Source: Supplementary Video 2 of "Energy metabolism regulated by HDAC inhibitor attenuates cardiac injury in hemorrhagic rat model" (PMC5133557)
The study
The authors give valproic acid (VPA), a histone deacetylase inhibitor, to rats after severe blood loss and to hypoxic rat H9c2 cardiomyoblasts. They examine energy metabolism, mitochondria and the role of the mitochondrial protein MCL-1.

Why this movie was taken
It is one of a set of live-cell movies comparing mitochondria in hypoxic H9c2 cells with or without VPA and with MCL-1 raised or lowered. Here the cells carry an empty vector (normal MCL-1 control) and are treated with VPA; the partner movie shows the same cells without VPA. Elsewhere in the paper hypoxia is mimicked with 2 mmol/L CoCl2; the exact schedule for this movie is not given in the text available. Green shows mitochondria; the dye is not named there. Single panel, DeltaVision microscope. The printed clock runs from 0 to about 8 h, with about 49 distinct frames, so roughly 10 min apart. Scale bar 25 µm.

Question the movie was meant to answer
What happens to the shape, distribution and brightness of mitochondria over about 8 h of hypoxic injury in control-vector cells given VPA?

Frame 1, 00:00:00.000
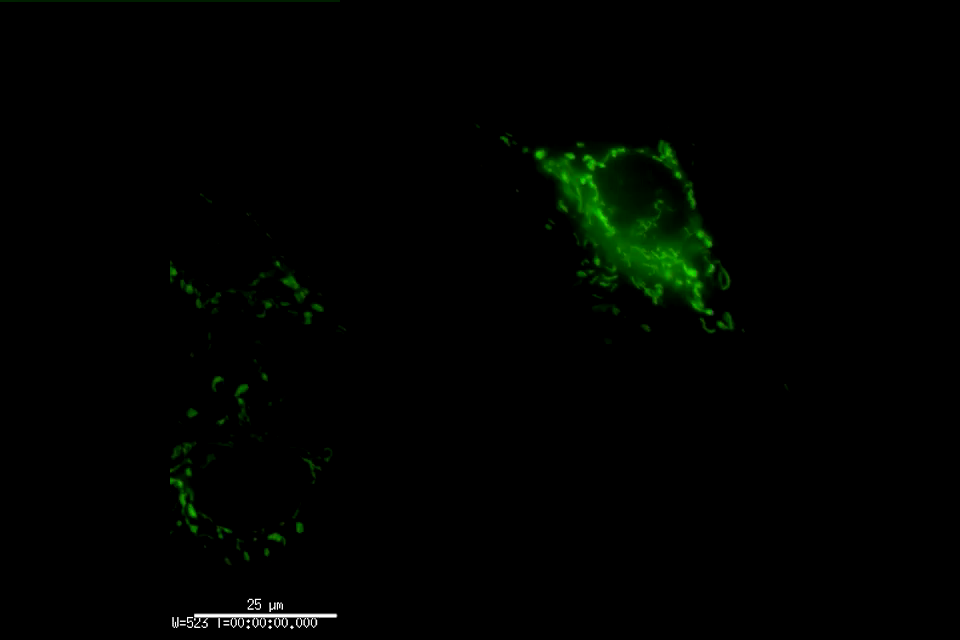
These are H9c2 cells, rat cardiac myoblasts whose mitochondria make ATP by oxidative phosphorylation and continually fuse, divide and travel along microtubules. Hypoxic stress, or the cobalt mimic used elsewhere in the study (which stabilises HIF-1α without removing oxygen), typically tips this balance toward fission, depolarisation and mitophagy. MCL-1 restrains BAX and BAK at the outer membrane, and in other cells a matrix form supports cristae, ATP synthesis and fusion. The movie asks how mitochondria fare when VPA, which inhibits histone deacetylases and so alters gene expression, is given to cells with normal MCL-1.

At clock zero the cells already differ. One spindle-shaped cell packs strongly labelled mitochondria around its unlabelled nucleus, with short threads and rods in the cell body and separate rods, beads and a few closed loops toward its edges and tips. Its haze is probably out-of-focus mitochondria in a thick cell, though dye in the cytosol is possible. Two neighbours hold sparse, dim, mostly short mitochondria around their nuclei. The network is therefore partly fragmented at the start, perhaps from stress already under way, although myoblasts vary. Because the dye is unnamed, brightness could reflect loading, mitochondrial mass or membrane potential, so the dim cells are not necessarily depolarised.

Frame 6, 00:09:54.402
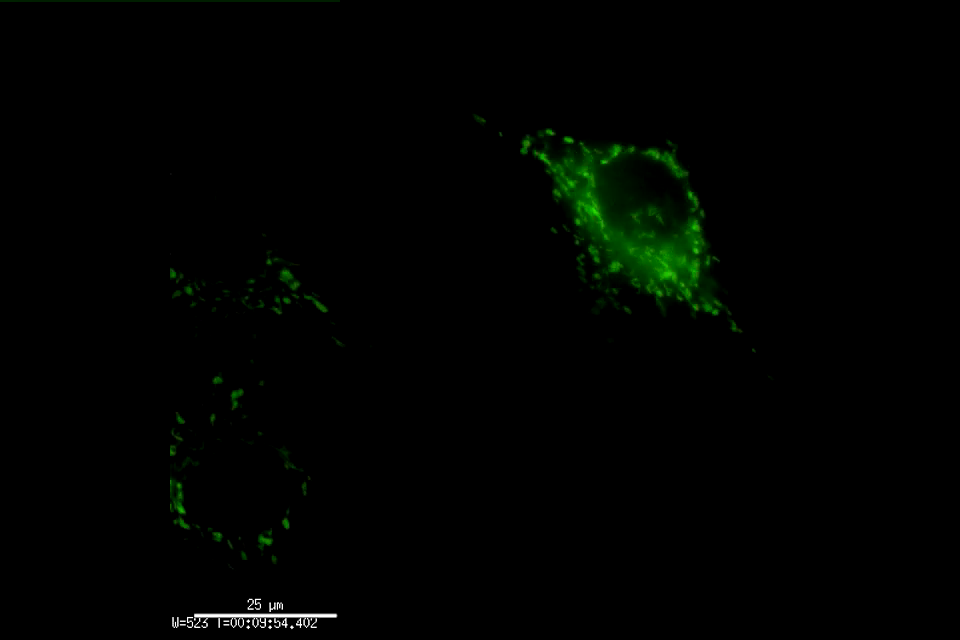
The mitochondrial network in the brightly labelled cell breaks partly into smaller units within ten minutes. The closed loops and curved rods near its lower tip are gone, the thread over the nucleus now appears as separate short pieces, and more of the edge holds beads and stubby rods. Fission by DRP1, which can cut a mitochondrion within minutes, outpacing fusion is the likely cause, although loops may also open without being cut and most units in the cell change little in length. A focus shift could hide parts of threads, but the change also shows among well-resolved mitochondria at the thin cell edge. Stress is one possible trigger and imaging light another; new gene expression induced by VPA is unlikely to act this fast, though treatment may have begun earlier.

Mitochondria also now lie in single file along the lower process, probably carried on microtubules. A lone faint mitochondrion already lay far out along this line at clock zero, so the process was probably there beforehand and is being filled rather than newly drawn out. The cell keeps its spindle shape and most of its label, so there is no sign of collapse. The neighbours' mitochondria rearrange and look slightly smaller and dimmer, too small a change to call depolarisation.

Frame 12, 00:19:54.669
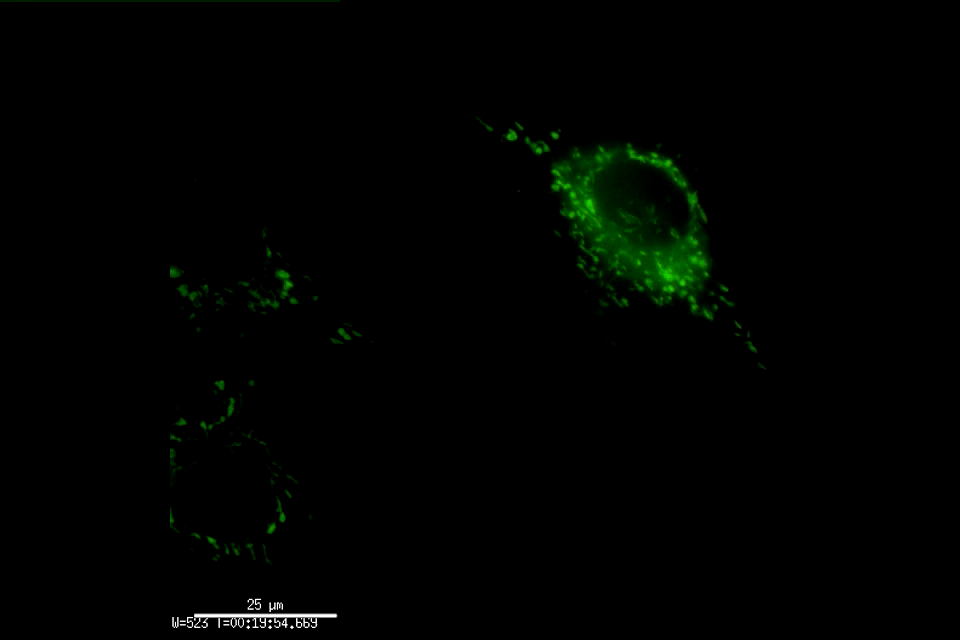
The brightly labelled cell draws its body in around the nucleus while keeping mitochondria in the processes at both ends. Its upper shoulder narrows, so the mitochondria that sat there now lie a few micrometres from the main mass, and more rods are strung along the lower process. Body contraction, probably by actomyosin, could leave them behind, but the added rods in the lower process also suggest outward transport, probably by kinesin on microtubules. The rounder body could be early stress or ordinary myoblast shape change.

Fragmentation does not clearly advance. Beads and short rods still dominate, but a few longer rods lie along the thin edge and a small ring appears in the upper process, so the earlier shortening looks less like a one-way shift to fission. The label stays strong, with no sign of collapse.

The upper neighbour now has a small group of mitochondria out in its process, and the lower one has slender rods fanning from its edge, so mitochondria remain mobile in the dim cells too.

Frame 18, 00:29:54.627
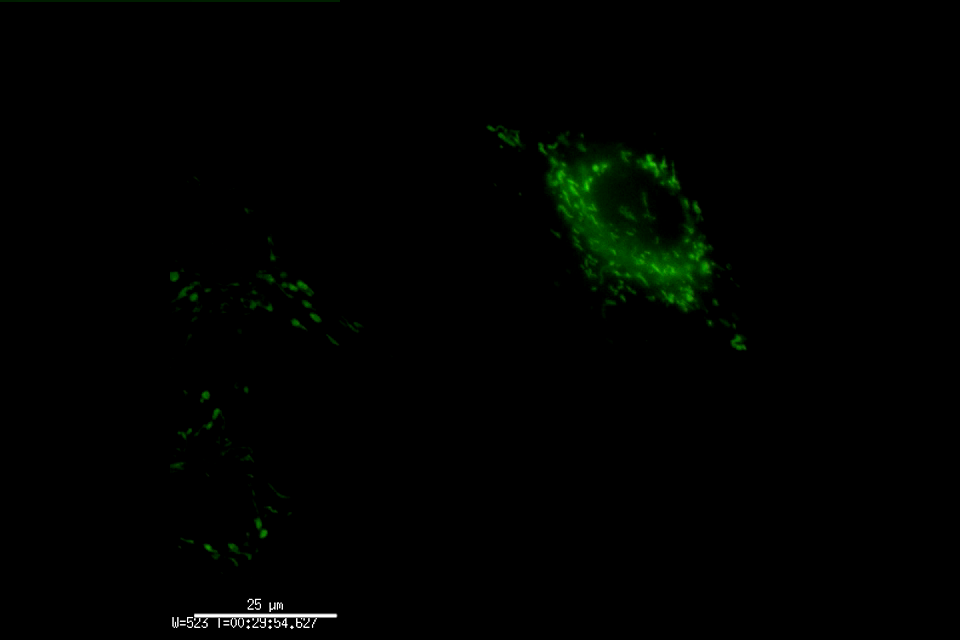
The brightly labelled cell lengthens some of its mitochondria again, which supports reading the early fragmentation as a reversible swing between fission and fusion. Short rods now outnumber beads along the flank beside the nucleus and lie roughly parallel to the cell's long axis, and the beads and ring in the upper process give way to bent threads. Mitofusin- and OPA1-driven fusion could do this within ten minutes, though refocusing or reorientation of rods seen end-on could contribute.

The body returns to a narrower spindle, so its rounding was probably ordinary shape change rather than progressive injury. The file of mitochondria in the lower process is replaced by a few faint pieces and a curled cluster about 5 µm closer to the body, suggesting retrograde transport, probably by dynein, or retraction of the process.

The lower neighbour is moving out of the imaged field, probably by migrating: the near side of the mitochondrial ring around its nucleus shifts about 4 µm toward the field edge, and the dense cluster that lay on the far side is no longer in view. The upper neighbour repositions its mitochondria but stays put, so this is not stage drift. The bright cell has lost about a fifth of its total label since the start, too smooth and partial to call depolarisation.

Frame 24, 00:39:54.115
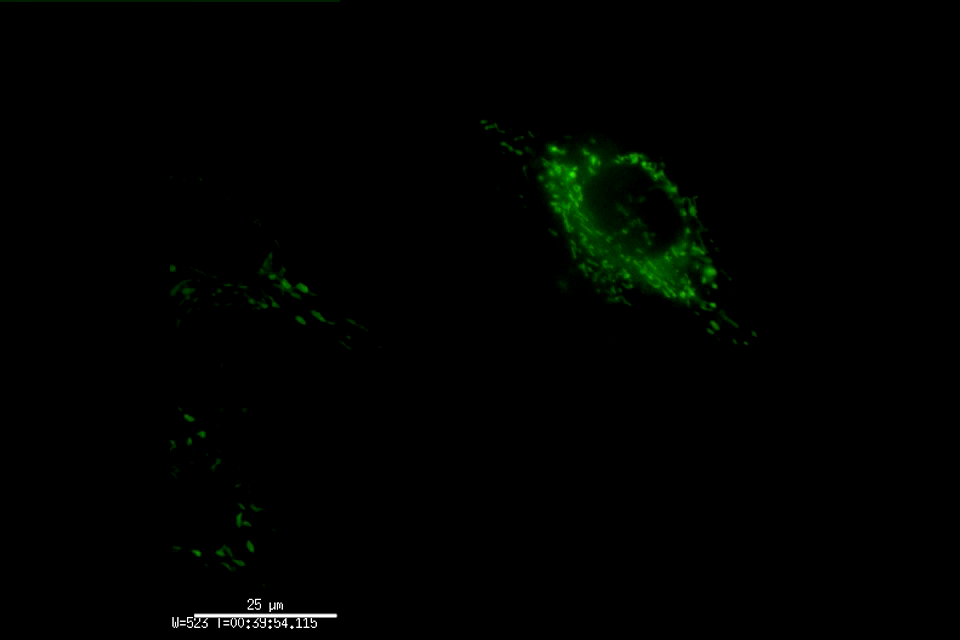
The brightly labelled cell keeps elongating mitochondria in its body while dispersing them in its processes, so its network is being remodelled locally. Parallel rods and threads now run beside the nucleus and converge on the base of the lower process, and a thin thread follows the opposite edge. Fusion probably contributes, with microtubules setting the alignment, but beads and short rods persist at the upper shoulder and lower flank.

In the lower process, separate rods and dots replace the curled cluster, the farthest about 3 µm beyond it. The earlier retreat was therefore temporary; kinesin-driven transport or renewed extension of the process could carry them out. The tangle in the upper process likewise spreads into short pieces, by untangling, fission or both.

The lower neighbour keeps moving out of the field, the visible edge of its nucleus having shifted about 10 µm since clock zero, so its smaller count of mitochondria is largely departure from view rather than loss. Those that remain are still well labelled. The upper neighbour keeps its mitochondria strung along its process. Strong label in the bright cell still gives no sign of collapse.

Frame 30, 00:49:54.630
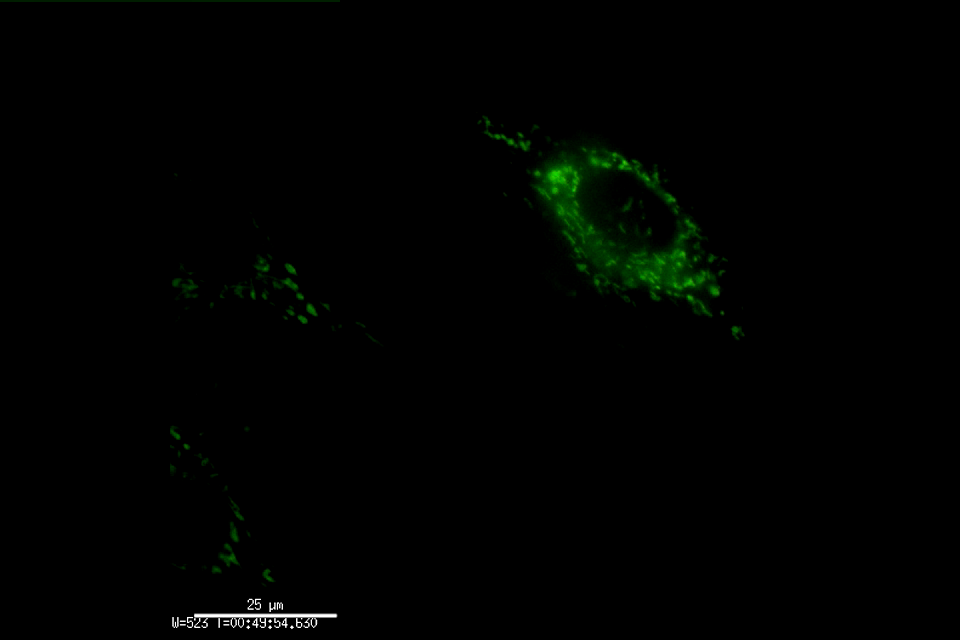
The brightly labelled cell gathers part of its network against the nucleus. Mitochondria scattered over the upper shoulder now form a compact patch at the upper nuclear pole, and the loose group bulging from the lower flank is largely gone. Dynein could pull them toward a microtubule-organising centre there, although cell narrowing or a focus change could also contribute. In other cells hypoxia drives perinuclear clustering, but one interval cannot establish that here.

Elongation is not sustained everywhere. Parallel rods persist along the nuclear flank, while shorter pieces replace those at the base of the lower process, the opposite edge loses its thin thread, and small rings appear along the lower edge. Mitochondria in the lower process again form a curled cluster, while those in the upper process join or line up in a beaded chain, so traffic keeps reversing.

The upper neighbour's mitochondria look rounder, from fission or mild swelling. Most of the lower neighbour's nuclear region has now left the field, and short rods line the part of its nuclear edge still in view. The bright cell has lost about a third of its total label, a steady decline that bleaching, dye loss or mild depolarisation could each explain, but its mitochondria remain sharply marked.

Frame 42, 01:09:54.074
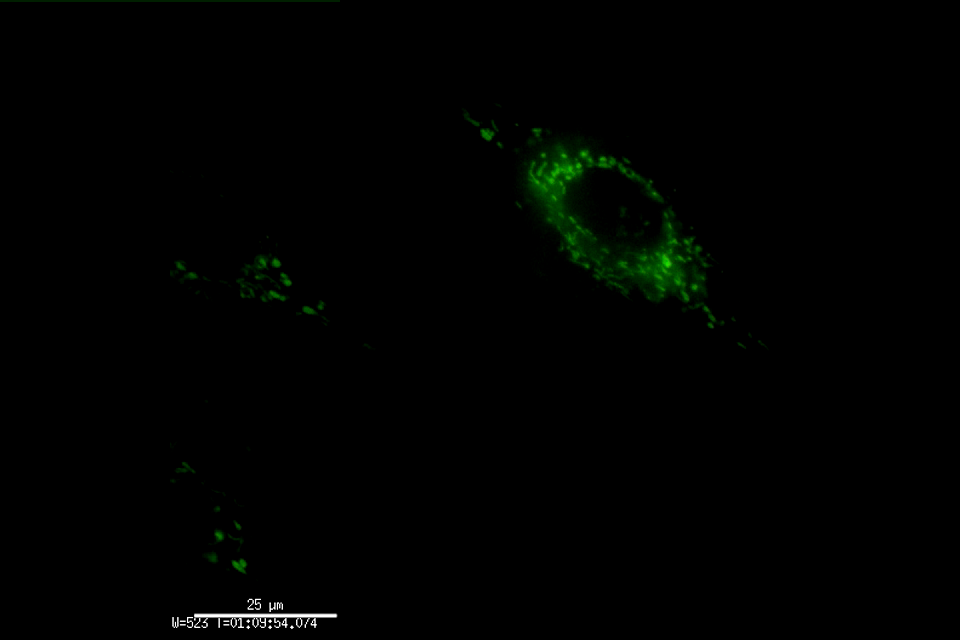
The brightly labelled cell spreads its mitochondria back out, so the earlier perinuclear gathering was transient rather than the start of hypoxic clustering. The compact patch at the upper nuclear pole has loosened into separate beads and short rods. At both ends mitochondria sit farther out, their span growing from about 59 to 65 µm; the curled cluster in the lower process is replaced by a sparse file of rods. Kinesin-driven transport, process extension or both could do this.

Shape still varies locally: beads and small rings line the upper nuclear edge, while rods persist along the lower flank. The mitochondria over the nucleus are fainter and shorter, probably partly a focus effect. The cell's total label is now down by about two-fifths, although each mitochondrion still stands out clearly.

The upper neighbour packs rounder mitochondria near its nucleus, from fission or swelling. The lower neighbour's nuclear region has left the field, so the row of rods along its nuclear edge disappears mainly because the cell has moved on; what remains is its trailing part, with a few blob-like units. Both keep well-labelled mitochondria, arguing against cell-wide depolarisation.

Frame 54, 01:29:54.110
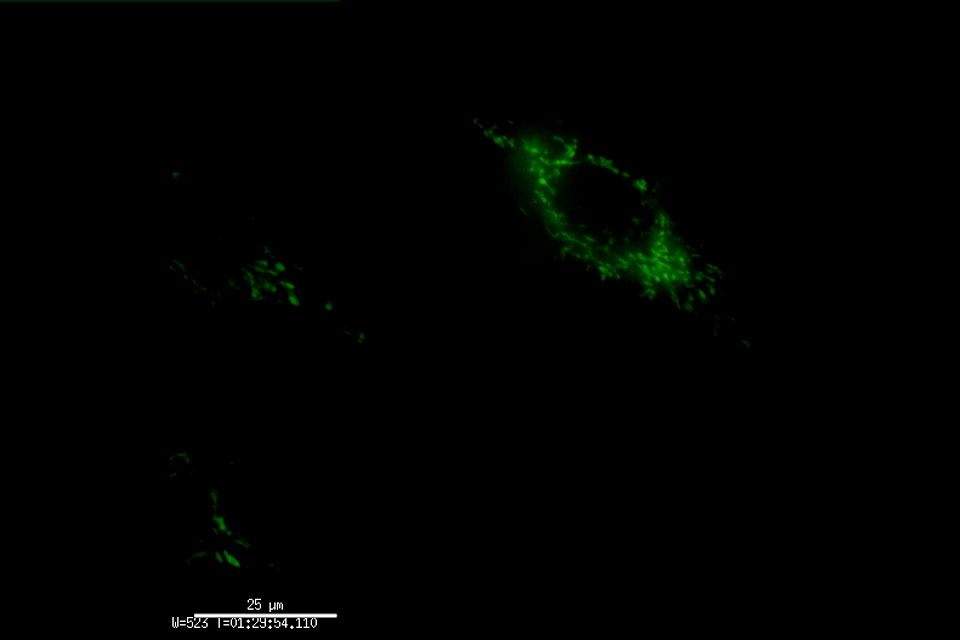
The two neighbours lengthen their mitochondria again, so the rounding noted earlier was reversible and not a steady move toward fission or swelling. In the lower cell's trailing part, blobs still present ten minutes ago give way to slender rods radiating from a small cluster. The upper cell's cluster becomes mostly short, roughly parallel rods, with a few pieces farther out along its process. Fusion, or round units being pulled out along microtubules, could do this; some may be rods seen end-on that have tilted into view.

The brightly labelled cell shifts mitochondria toward the base of its lower process, where they form a dense mass with rods fanning outward. Its nucleus has meanwhile slid about 7 µm toward the upper process since clock zero, while the mitochondria at that process's tip have hardly moved, so part of the mass may simply be left behind it. The upper nuclear edge keeps only a thin beaded file, and the bead patch at the upper pole becomes a curved chain. The lower process now holds only a few faint pieces, and the mitochondrial span shrinks to about 62 µm, through inward transport or process retraction. Total label has fallen to about half its starting value, and individual mitochondria to about three-quarters. Bleaching, dye loss, thinning or mild depolarisation could contribute; none is distinguished here.

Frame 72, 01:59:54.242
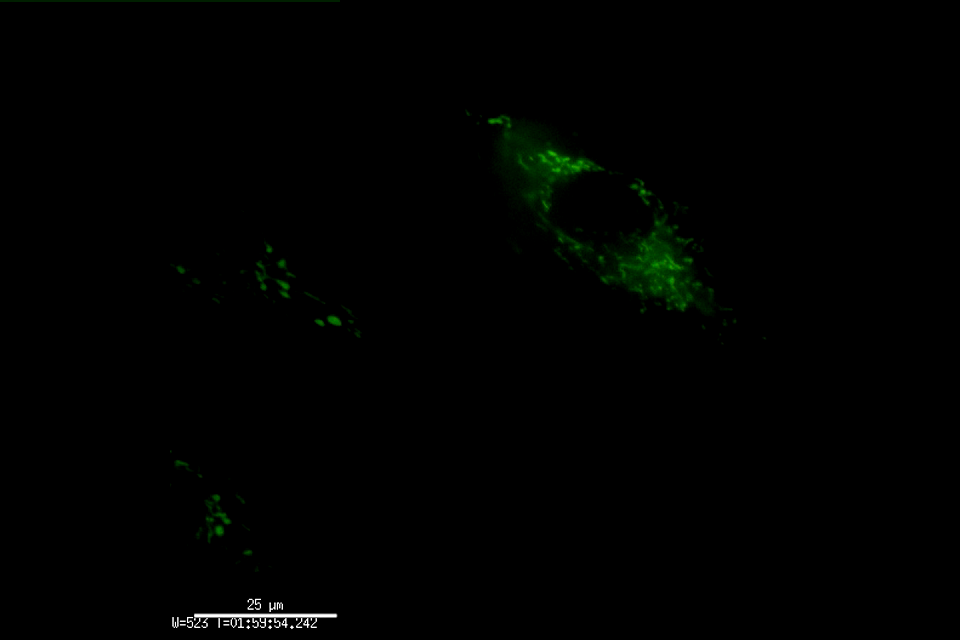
The two dim neighbours round up their mitochondria again, so the lengthening seen earlier was itself temporary. In the upper cell, the parallel rods give way to fewer, separate ovals. A large round body, up to about 2 µm across, appears in its process and persists while shifting slightly outward. In the lower cell, slender rods become beads, mostly in the last ten minutes. Fission alone would give smaller pieces, so the thick bodies suggest swelling, rods curling into balls or tight clumping. They retain strong label, which argues against dye loss there, although focus changes could hide thin mitochondria.

The brightly labelled cell instead reorganises around its nucleus. Mitochondria at the upper shoulder spread as beads, then gather into a band of rods along the nuclear edge, probably by dynein-driven transport and possibly some fusion. The mass below the nucleus stays put but contains finer threads. Sparse pieces still reach both tips, with no sign of cell collapse.

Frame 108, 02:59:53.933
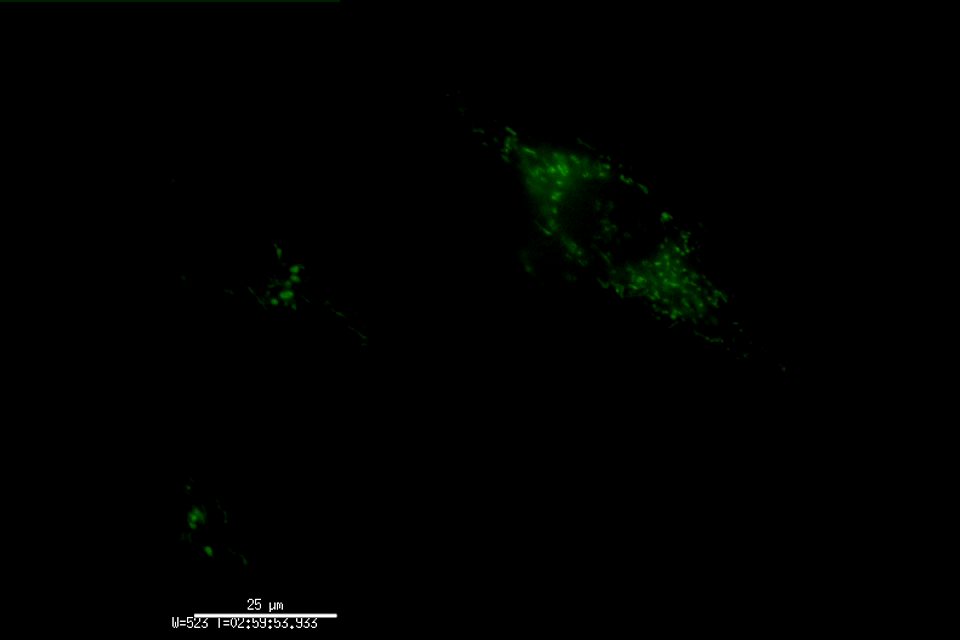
The brightly labelled cell stretches while breaking much of its network into shorter pieces. Rods fan from the mass below the nucleus twenty minutes in, but short rods and beads dominate from about half an hour onward. This is the longest-lasting shift toward fragments so far, consistent with fission outpacing fusion. Fragments also spread along both processes, widening the mitochondrial span from about 66 to 76 µm, through process extension, transport or both. Short mitochondria appear across the nucleus and remain, perhaps because the cell flattened or the focal plane moved.

Its label weakens gradually, from bleaching, dye loss or mild depolarisation; sharply labelled mitochondria argue against collapse.

The neighbours instead gather their mitochondria. In the upper cell, the large round body moves back and joins a cluster near the nucleus, while the opposite process nearly empties. The lower cell briefly strings mitochondria along its process, then keeps mainly two compact clumps. Inward transport and clumping probably contribute, though mitophagy or focus could reduce what is visible.

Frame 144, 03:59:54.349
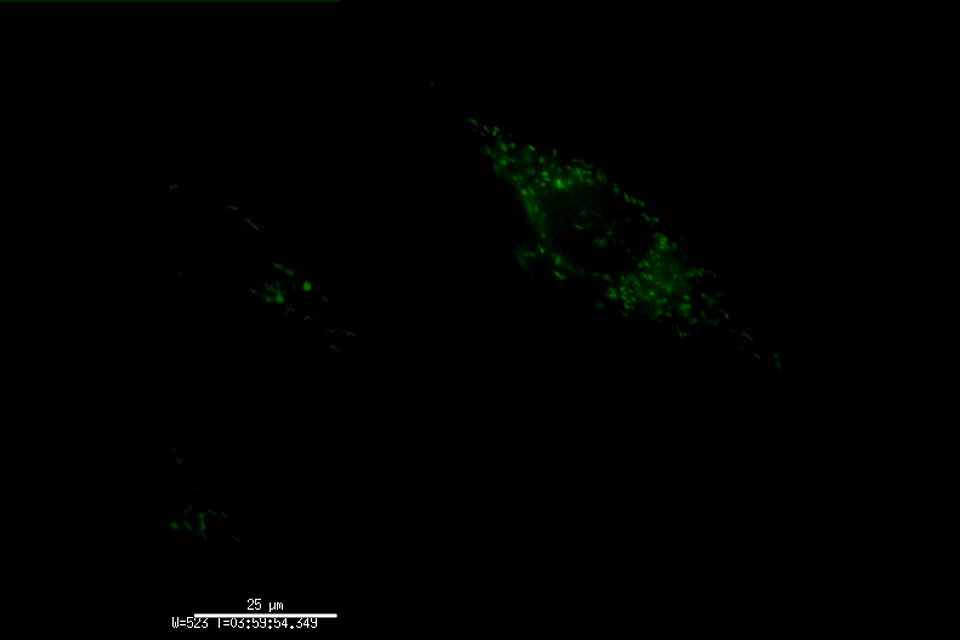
The brightly labelled cell loosens the dense mitochondrial mass at its upper nuclear pole. The mass stays compact for the first half hour, then spreads from about forty minutes until separate units fill the base of the upper process. Outward transport and flattening of this thick region could both contribute. Local haze fades as it disperses, supporting out-of-focus mitochondria as its source. Mitochondria in the side bulge also sharpen late, so a focus change may add to the effect.

Short curved rods are common at 40–50 minutes but give way to beads around the upper pole by the hour. Fragmentation therefore still fluctuates. The outermost mitochondria reach somewhat farther, the span mostly lying between 74 and 82 µm.

The neighbours undo their clustering. The upper cell sends rods back into its nearly empty process late in the hour, while one large round body remains. The lower cell's trailing part opens its clumps into small beads and rods, noticeably dimmer and nearer the field edge. Clumping was thus largely reversible. Bleaching, dye loss or mild depolarisation could explain the dimming, but distinct labelled mitochondria argue against complete depolarisation.

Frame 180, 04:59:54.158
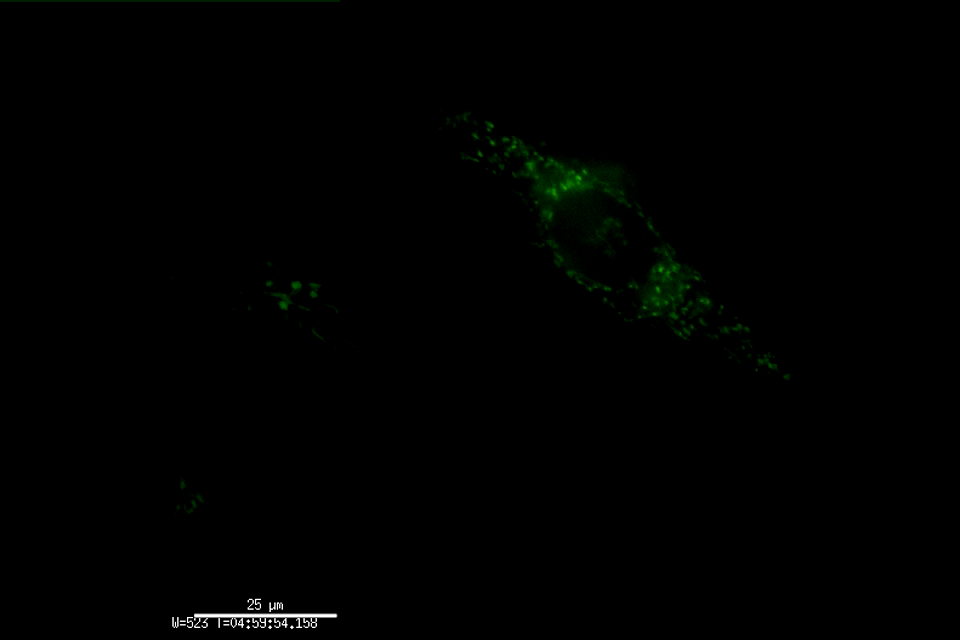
The brightly labelled cell slims around its nucleus and redistributes its mitochondria to the two nuclear poles and into both processes. The side bulge still holds a cluster for the first half hour. From about forty minutes it flattens into a thin chain along the nuclear edge, which continues to the end. Actomyosin-driven narrowing probably squeezes mitochondria from the flank, while microtubule transport helps fill the processes. Haze returning beside the upper pole suggests that part of the cell is thickening or lifting out of focus. Short rods and beads still dominate. From about half an hour mitochondria in the lower process reach the edge of the imaged field, so the visible span, mostly 73–87 µm, is a minimum. Individual mitochondria hold their brightness through the hour, so the early dimming has levelled off and there is no collapse.

The neighbours diverge from it. The upper cell again largely loses the rods in its process, keeping several bright round bodies near the nucleus, consistent with renewed swelling or curling. The lower cell's mitochondria become fewer and fainter as the remaining group slides closer to the field edge, so departure probably explains much of the loss, with dye loss, depolarisation or mitophagy as possible additions.

